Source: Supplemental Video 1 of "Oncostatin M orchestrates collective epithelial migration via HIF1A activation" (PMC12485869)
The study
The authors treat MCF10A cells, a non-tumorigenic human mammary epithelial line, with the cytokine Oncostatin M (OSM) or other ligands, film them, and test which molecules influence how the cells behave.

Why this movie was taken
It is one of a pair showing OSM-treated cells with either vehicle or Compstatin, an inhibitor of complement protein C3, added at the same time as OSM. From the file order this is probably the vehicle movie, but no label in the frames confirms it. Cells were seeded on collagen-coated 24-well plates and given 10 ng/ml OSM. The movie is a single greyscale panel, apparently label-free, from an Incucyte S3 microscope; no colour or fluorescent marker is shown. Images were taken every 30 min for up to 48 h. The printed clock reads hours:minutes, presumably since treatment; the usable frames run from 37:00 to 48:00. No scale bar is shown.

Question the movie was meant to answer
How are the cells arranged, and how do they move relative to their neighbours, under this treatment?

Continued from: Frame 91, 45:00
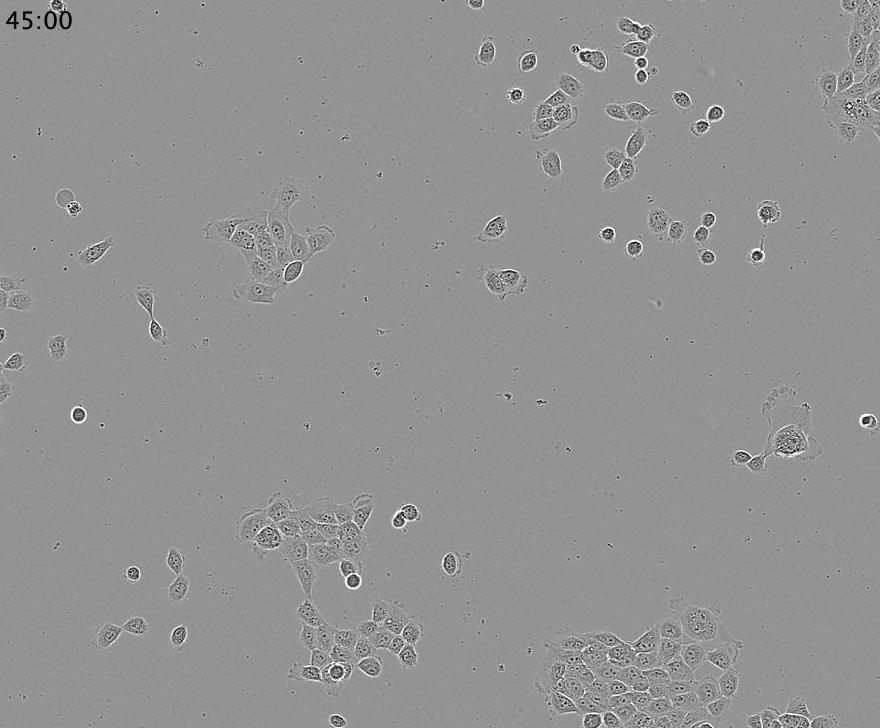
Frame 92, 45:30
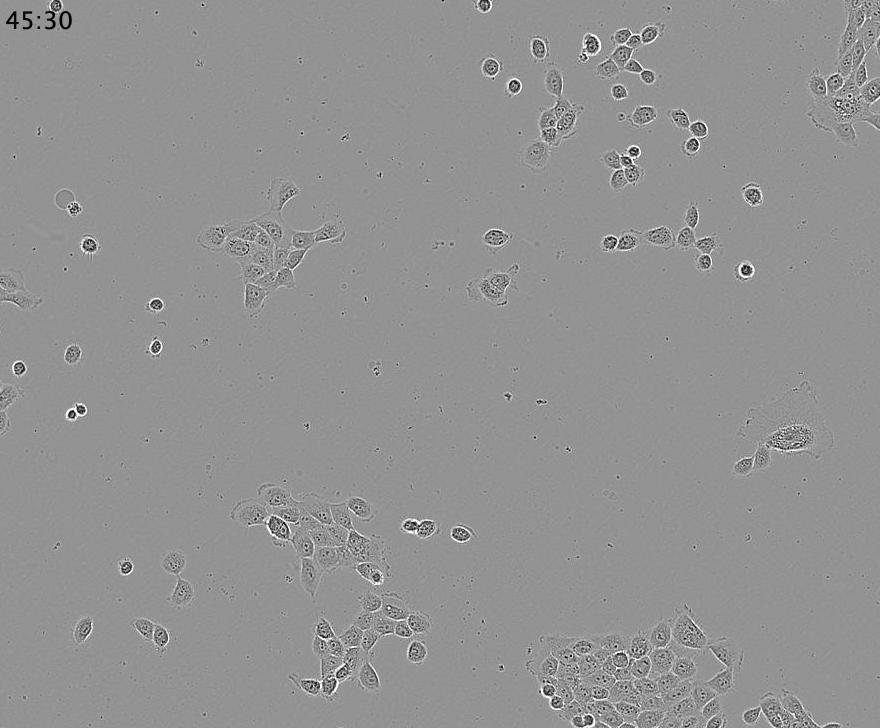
Scattered cells are joining up again even as traction finishes breaking the stretched links. In the upper right, separate singles and pairs have lined up into a branched chain of about seven cells within 30 minutes. Crawling probably brings them into contact and new cadherin contacts hold them briefly. Above them, a single docks on the detached cluster, and three neighbours form a short chain. The thin-tailed cell instead loses its tail and rounds up, farther from its former partner, supporting a retraction fibre.

The bottom island's neck has parted: its stretched cell now ends in a free tip, although the lower group moves up close to the sheet's right flank. The narrow-waisted daughters also separate at last, about five hours after their division at left. Both are rounded, as expected when tension is released, though whether a midbody or a junction gave way cannot be seen. At lower left, the middle cell swaps partners.

A round left-hand cell becomes two small touching bodies, probably by division. The giant cell broadens its lamella but keeps both small neighbours at its edge.

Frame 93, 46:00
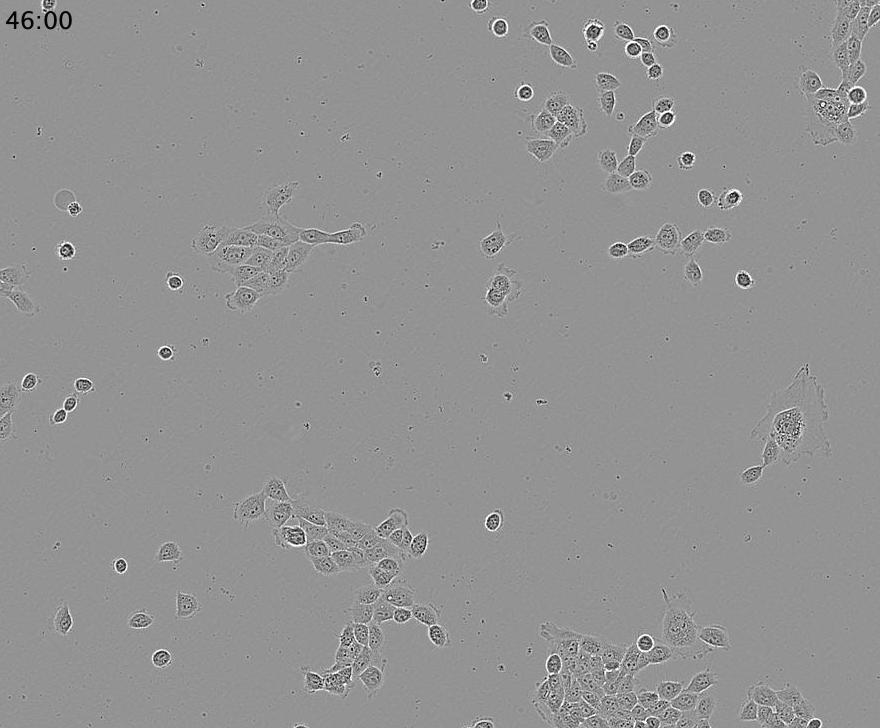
Small groups are now merging with each other, while two-cell contacts fail. In the upper right, the five-cell cluster and the separate cells beside it link into one bent chain of about eight cells, probably because crawling brings their edges together and cadherin contacts form fast enough to catch them. The chain below sheds its upper branch cell but otherwise holds. At lower left, by contrast, both pairs part, leaving five singles.

The bottom island recovers: the two neighbours on its right dock, and the lower group reconnects there. Its free-tipped cell draws back into the sheet, so 45:30's parted neck was a temporary break.

Border traction continues elsewhere. The left island extends a one-cell-wide arm of two stretched cells without breaking. At the lower-right sheet, a large lamellar cell pulls outward, opening bare collagen behind it but staying linked. The giant cell repolarises toward the upper cells into a pointed lamella, with its two small neighbours trailing in file.

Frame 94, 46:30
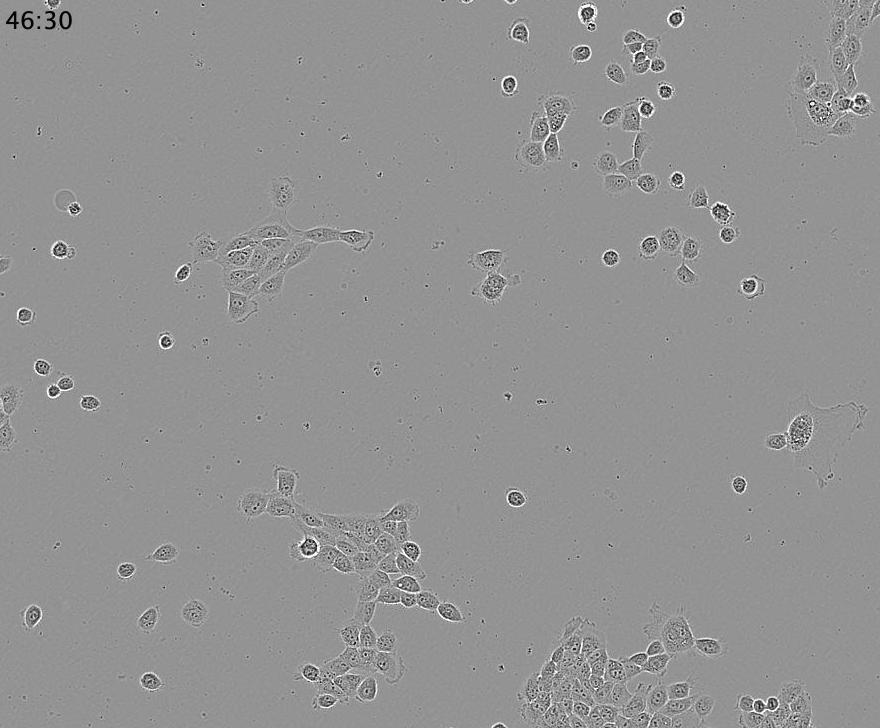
Three-way or broader contacts are lasting through this interval while end-to-end links keep turning over. The bent eight-cell upper-right chain stays joined but changes members: one top cell drops off as a neighbour, freed when its own pair parts, docks there. The five-cell cluster beside it elongates without losing anyone, and a loose string above draws into a compact group, probably by actomyosin tension on fresh contacts. The chain below sheds both end cells and keeps its lower branch cell only by a pointed tip. A nearby cell rounds with a spiky rim and touches two others, probably the chain's earlier lost branch cell and one of its newly shed ends, so released cells can find a partner within 30 minutes.

The giant cell swings its lamella away from the small neighbours, so their file was not stable following: one stays at its rear while the other detaches and rounds.

The bottom island gains another single at the end of a side file. The left island keeps its arm, and the lower-right sheet keeps its lamellar cell, now contracted, so these junctions still bear load. The lower-left singles move but meet no one.

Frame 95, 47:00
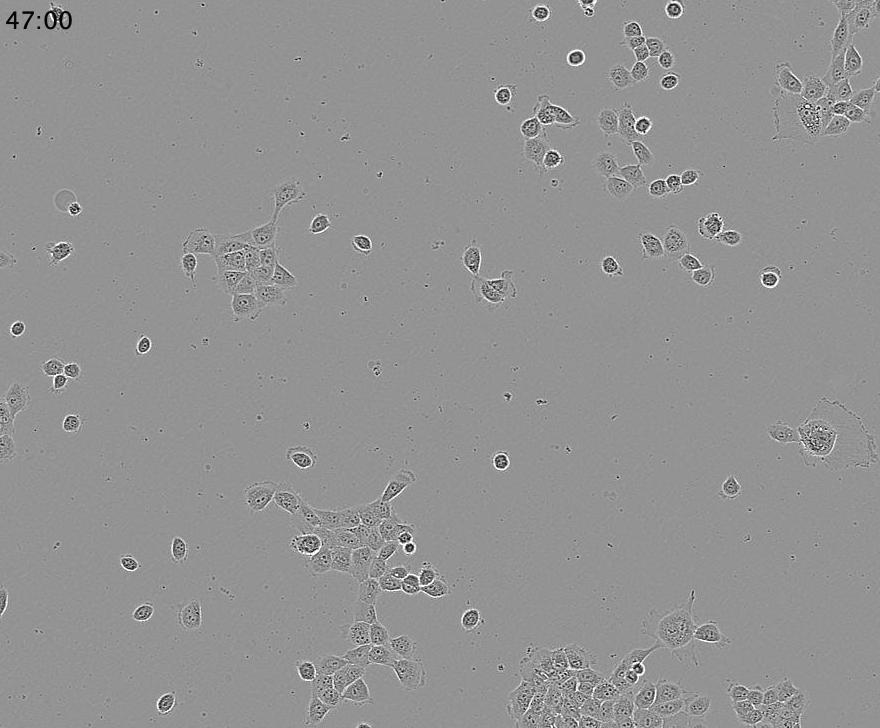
The end-to-end links that had been carrying load are now failing, while multi-contact cores hold. The left island's one-cell-wide arm breaks up and its two stretched cells become separate, shortened singles, so its survival at 46:30 was only temporary. The body of the island stays joined and now pulls out another stretched cell at its top. The bottom island likewise sheds a top cell and the end of its side file, whose remaining cells bunch together. This fits actomyosin pull outpacing single junctions, with tension shared where cells touch several neighbours.

Released cells soon find partners. The bent upper-right chain loses its lowest cell, which joins a nearby single and probably the spiky cell's former neighbour in a new trio. Three cells on the far left also gather. The five-cell cluster rearranges without losing members.

The lower-right lamellar cell stays linked through one elongated neighbour. The giant cell respreads more evenly, still touching its flattened companion. A round cell on the bottom island's edge becomes two small bodies, probably by division.

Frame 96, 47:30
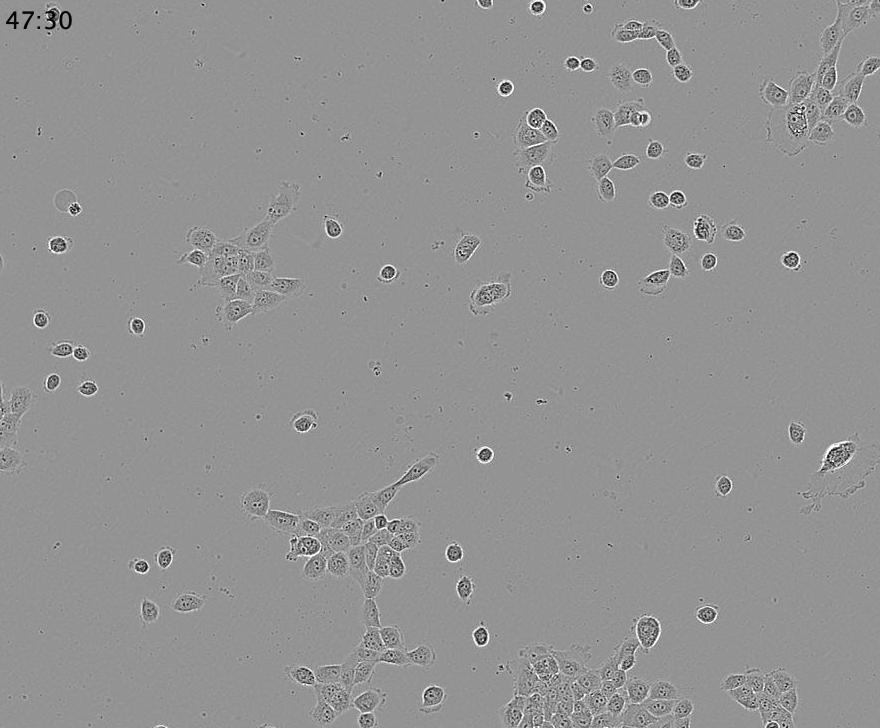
Thin contacts keep failing, but cores with several neighbours mostly hold, and pulling cells now retract. In the upper right, the bent chain comes apart: its linking cell becomes a single, and the three-cell string below leaves a pair and a lone cell. The three-cell core probably persists, though its contacts have narrowed almost to points. The spiky cell loses its partner, while three cells below form a new file. The five-cell cluster stays joined.

The giant cell sheds its companion and swings its lamella away from it, so touching did not become stable following. At the lower-right sheet, the lamellar cell collapses into a compact body at the sheet's tip and loses its outer neighbour. Its inner junction therefore outlasted its traction, probably aided by actomyosin contraction.

The bottom island stretches a tapered arm at its top but probably sheds side cells. The far-left trio loses a member. Two round upper-right cells each give way to two small touching bodies, probably by division.

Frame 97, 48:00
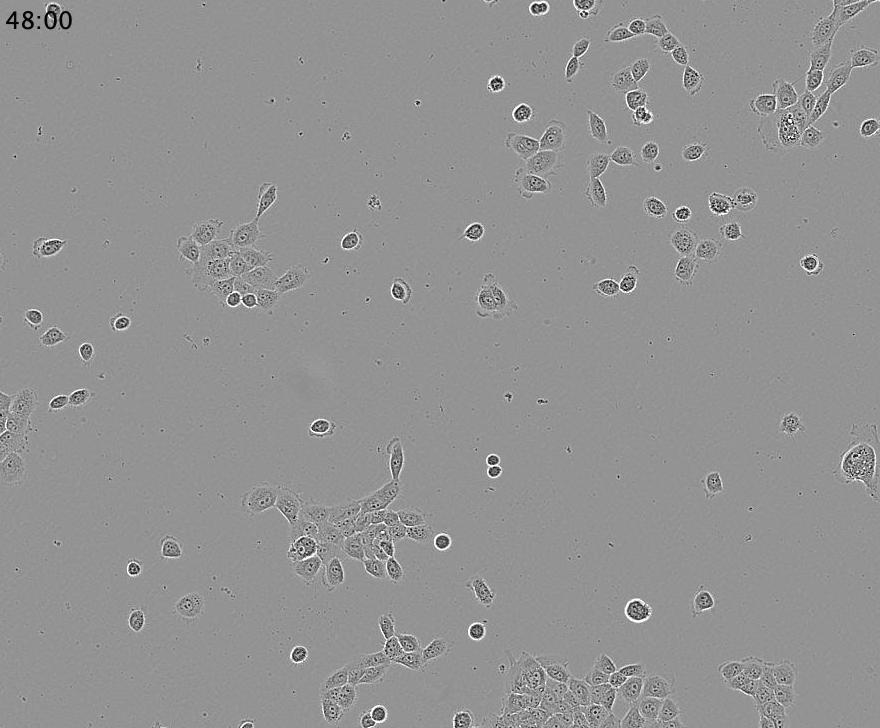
At the last frame the cells are still exchanging partners, and no stable final arrangement has appeared. In the upper right, the lamellar cell of the three-cell file leaves its two partners and docks on a single, while those two become part of a compact trio. The spiky cell also gains a neighbour. The three-cell core holds despite its narrow contacts, but the five-cell cluster loses its rounded top cell.

Even larger groups fail at weak points. The bottom island's neck parts again, and the left island's top cell hangs by a thin link. At the lower-right sheet, the collapsed cell is now round and detached, so its inner junction did not last. Loss of adhesion or entry into mitosis could explain this. The giant cell has moved to the limit of the field with a lamella still showing, so how far it is spread cannot be judged.

One isolated round cell becomes two touching bodies, and two small upper-right cells spread while joined; both probably reflect division. Overall, island cores outlast exposed links, but C3's role needs the Compstatin comparison.

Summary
MCF10A cells crawl on collagen using integrin adhesion and actin-driven lamellipodia, while cell-cell junctions, probably cadherin-based, resist being pulled apart. From 37:00 to 48:00 these forces kept trading places. Islands moved and reshaped as joined sheets. The left island's core stayed cohesive throughout, although it lost a two-cell arm at 47:00. The bottom island took in nearby pairs by 40:00 and a whole patch at 44:00. Its narrow neck parted at 41:30, 45:30 and 48:00, with partial rejoining between.

Scattered cells formed chains and lost them, often within 30 minutes: a lower-left chain became singles by 41:00, and an upper-right chain of about eight cells assembled at 46:00 and came apart by 47:30. A very large border cell pulled off the lower-right sheet at 41:30, broke its tether by 42:30, and the sheet held. Round cells repeatedly became two, for example at 37:30 and 40:30–41:00, so division also added neighbours. By 48:00 partners were still changing. In other MCF10A work, OSM drives clusters that migrate and merge, with an OSM-induced programme that includes pSTAT3 and P-cadherin; STAT activity was needed for growth and protease activity for cluster migration (PMC9546880). None of these molecules is visible here.

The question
Partly answered. Under this treatment, cells live as cohesive islands alongside singles, pairs and short chains. Island cells mostly move with their neighbours (left island, 37:00, 44:00 and 48:00), while scattered cells move independently and exchange partners (upper right, 44:00–48:00). Cores with many neighbours outlast one-cell-wide links, such as the left island's arm, present at 46:00 and gone by 47:00. Neither complete scattering nor stable collective migration describes the population. The file's earlier frames show only singles, pairs and small groups at 0:00, so the islands were built during the treatment, by division and joining.

The movie cannot show whether OSM caused this arrangement, since neither movie is an untreated control. In the companion movie, probably the Compstatin one, cells gather into flatter, more complete sheets: large islands hold about 93% of the cell-covered area at 48:00, against about 70% here, and about 3 isolated objects of single-cell size remain, against about 25. Both fields began with similarly sparse cells. This would fit uninhibited C3 favouring dispersal, but there is one field of each, neither is labelled, and the two could be exchanged.

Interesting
1. A large isolated cell above the lower-right sheet appears to fail division. It cleaves into two lobes at 36:30, closes into one round body by 37:30, and respreads as a single large granular cell at 40:30. It docks on the sheet by 42:00, pulls outward from its edge at 46:00 and is round and detached at 48:00. Confidence in failed cytokinesis is moderate. The giant granular cell that leaves the same sheet (41:30–48:00) may have a similar origin, but its birth was not followed; small cells that touch it do not follow stably. Another large granular cell stays in the right-edge sheet (44:00–48:00), so size alone does not force departure. Test with a nuclear reporter, DNA stain, SA-β-gal and E-cadherin imaging.

2. Links one cell wide fail while cores hold, probably because several junctions share actomyosin tension. I am confident of the pattern, less so of the cause. Test with E-cadherin and myosin reporters, traction force microscopy, and low-dose blebbistatin, which should prolong thin links.

3. The narrow-waisted left pair are daughters of a division seen at 40:30. They stay joined through repeated stretching and shortening until 45:00, when only a fine tether remains, and are separate round cells at 45:30, about five hours after division. This could be delayed abscission or a strong early junction; confidence is high that they stay joined, low on why. Test by filming tubulin, a midbody marker such as CEP55, and E-cadherin, with and without OSM.

